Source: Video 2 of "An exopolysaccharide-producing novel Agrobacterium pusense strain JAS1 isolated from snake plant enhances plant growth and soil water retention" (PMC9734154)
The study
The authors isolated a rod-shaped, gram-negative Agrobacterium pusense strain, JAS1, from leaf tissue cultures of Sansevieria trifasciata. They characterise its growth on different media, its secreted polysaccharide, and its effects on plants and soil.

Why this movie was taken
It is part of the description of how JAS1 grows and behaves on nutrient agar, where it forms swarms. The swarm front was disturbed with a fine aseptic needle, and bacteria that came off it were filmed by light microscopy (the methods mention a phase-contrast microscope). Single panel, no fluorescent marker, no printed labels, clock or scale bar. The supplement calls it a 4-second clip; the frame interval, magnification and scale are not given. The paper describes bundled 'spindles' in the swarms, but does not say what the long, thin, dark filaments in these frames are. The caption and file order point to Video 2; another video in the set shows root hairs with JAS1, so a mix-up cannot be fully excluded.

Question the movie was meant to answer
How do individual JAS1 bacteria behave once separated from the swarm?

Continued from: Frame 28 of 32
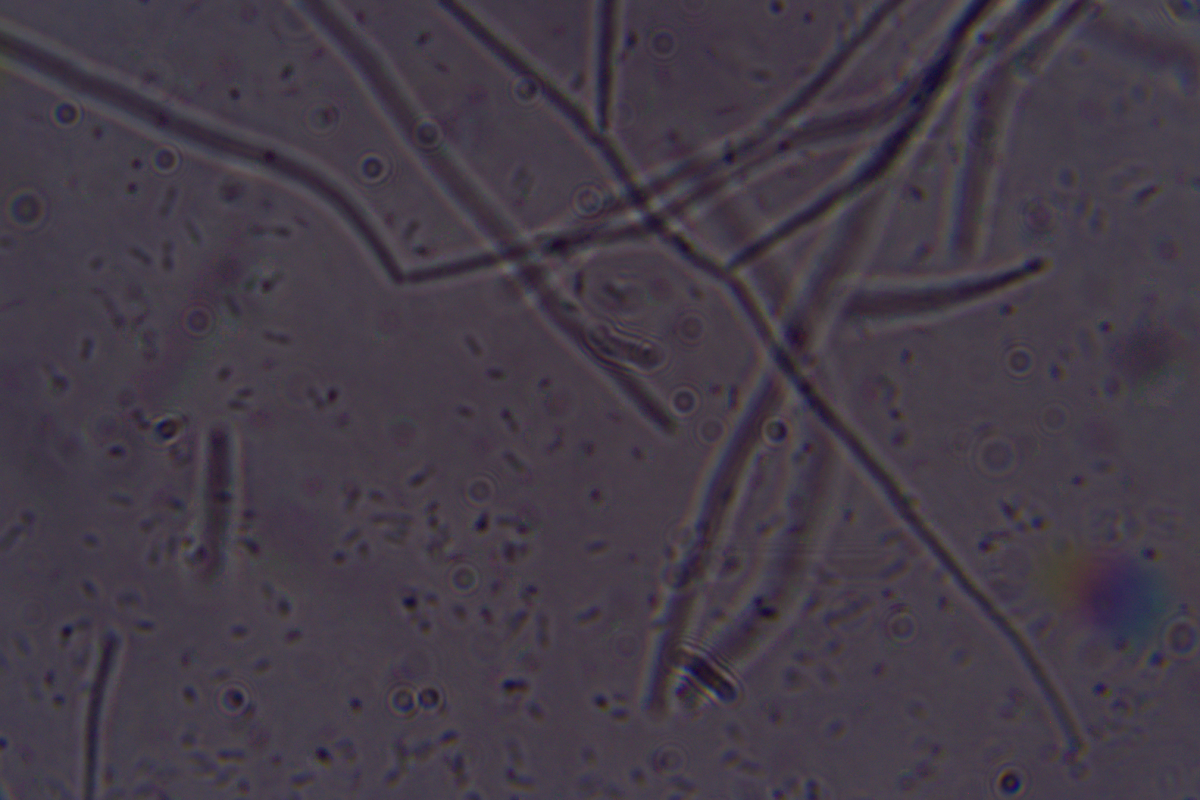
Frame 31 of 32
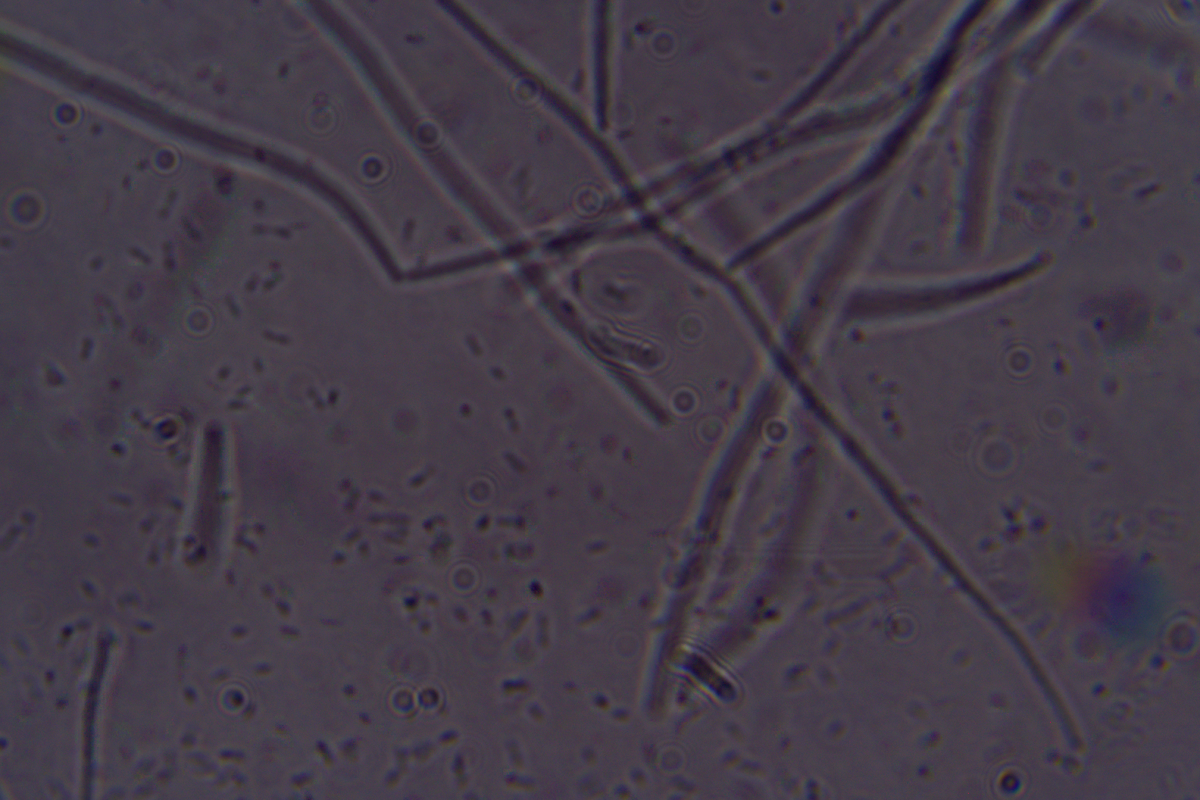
One JAS1 cell now leaves its partner. Beside the sharp bend, the lower of two neighbouring rods shifts off and reappears farther away in each of the last two frames along a nearly straight line, changing from a crisp rod to a rounder body, while its partner holds. It covers about one and a half to two lengths of a long rod, as expected if a loosely held cell frees itself and swims or drifts away. In the open fluid near the first bent strand, a thin streak advances along its axis by more than two lengths in the last step, too fast for the weak flow that moves the strands.

Other cells stay: a dark body below the long strand appears and then stays nearly still, suggesting a cell that settled or was caught. At that strand's end, a dark body beyond the tip becomes more distinct, possibly a cell touching it.

The isolated upright piece swings its lower end over a neighbouring dark body, while the small dark notch at its side barely moves and is probably a cell stuck to the glass. A large blurred body beyond the tapered piece drifts slowly and steadily, which supports weak local flow.

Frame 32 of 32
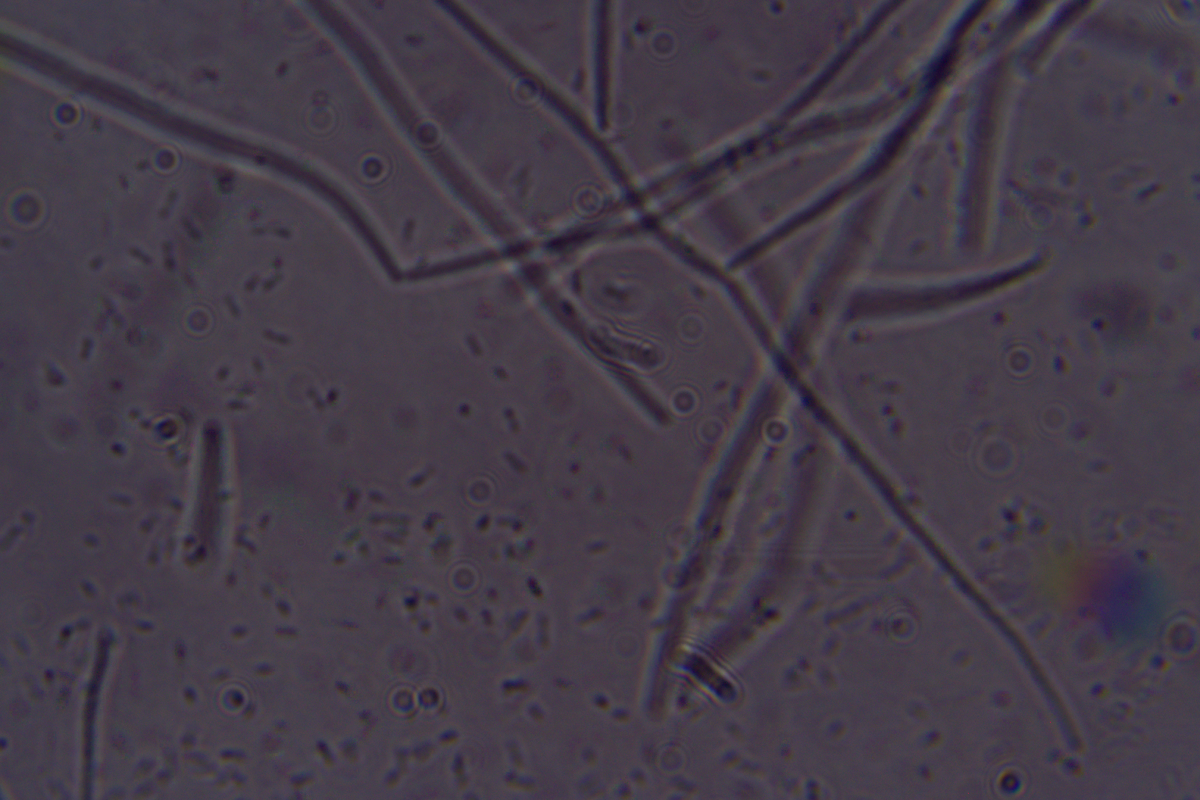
JAS1 cells show the same split in this last step: crisp rods keep place and angle while thin ones move along their own axes. The streak near the first bent strand goes on in the same direction for about one more rod length. In the fluid beyond the lower end of the isolated upright piece, another thin rod advances by nearly one length. Beside that piece, one of two touching bodies moves a little away and now looks rod-shaped; division is far too slow to explain this, so the cell probably turned or tilted. Below the long strand, the thin rod at the end of a small chain is no longer visible while the other members stay, probably because it swam off or left focus.

The filaments barely move and do not grow.

Over the clip, then, separated cells disperse singly or in pairs. Many are held at the surface, while others swim between them in independent directions. Runs of several rod lengths make self-propulsion much more likely than drift, although the flagella themselves are not seen.

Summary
JAS1 cells separated from the swarm lie as short rods, single or in waisted pairs, among long, unidentified filaments. Assuming 32 frames span 4 seconds, well-focused rods in the open fluid mostly keep place and angle: about eight in ten are still in place at frame 5 (0.5 s) and six in ten at frame 32 (about 3.9 s). Free rods this small should jitter, so these are probably held to glass or in polysaccharide. Counting faint, out-of-focus bodies too, only about a third are still in place at the end. The sharp rings never move and are probably dirt on the optics.

Between the settled rods, thin, blurred cells swim. Runs can be followed in frames 3–5, 8–12, 12–15, 15–19 and 20–24, each about four to seven lengths of a long rod. Meanwhile, loose filaments bend, tilt and creep: the sharp bend shifts and returns (frames 12–28) and the middle strand's free end retracts by about one and a half long-rod lengths over the clip. Weak, uneven flow explains this better than growth, which would take far longer.

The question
The movie shows that separated JAS1 cells lose the crowded, aligned state visible in the companion clip of the swarm front, and then either rest at the surface or swim alone. The swimmers point along their paths, take opposite or diverging courses in nearby fluid (frames 8–14 and 15–18), pass unmoved rods, and travel roughly ten times faster than the drifting strands. This makes flagellar swimming much more likely than drift, though flagella are invisible and there is no killed or non-flagellated control. The fastest well-followed cells cover about seven long-rod lengths in half a second (frames 8–12 and 15–19). If a long rod is about 2 micrometres, that is very roughly 30 micrometres per second, but the scale is missing and frame spacing seems uneven. Arrivals at settled cells (frames 5–7, 12) and one apparent departure (frames 29–31) suggest that resting and swimming are exchangeable. No return to the swarm or division is visible.

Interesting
1. Most crisp rods stay fixed while neighbours swim. In A. tumefaciens, surface contact is first reversible and then made permanent by a polar polysaccharide [PMC4018554]; a settled pair that changes tilt as a swimmer arrives (frames 5–7) would fit loose, early attachment. I am confident they are held, unsure how. Test with gentle washing, lectin staining and adhesin mutants.

2. The filaments are only about one and a half to two rod widths across, smooth, and sometimes sharply kinked. This is far too thin for root hairs, which the companion clip shows as broad, walled tubes, and fits elongated cells, polymer-bound bundles or fungal hyphae better. Confidence is high against root hairs, low for any one alternative. Test with a scale bar, DNA, membrane and cell-wall stains, and sequencing of picked filaments.

3. Dark bodies repeatedly appear beside or on filaments, a rod-like spur stays with one strand (frame 17), and a body lingers just beyond the long strand's tip (frames 29–32). Filaments could capture cells or serve as attachment sites, but chance overlap at different depths is equally possible, so confidence is low. Test by fast imaging at several depths, comparing contact times of live, non-flagellated and killed cells.

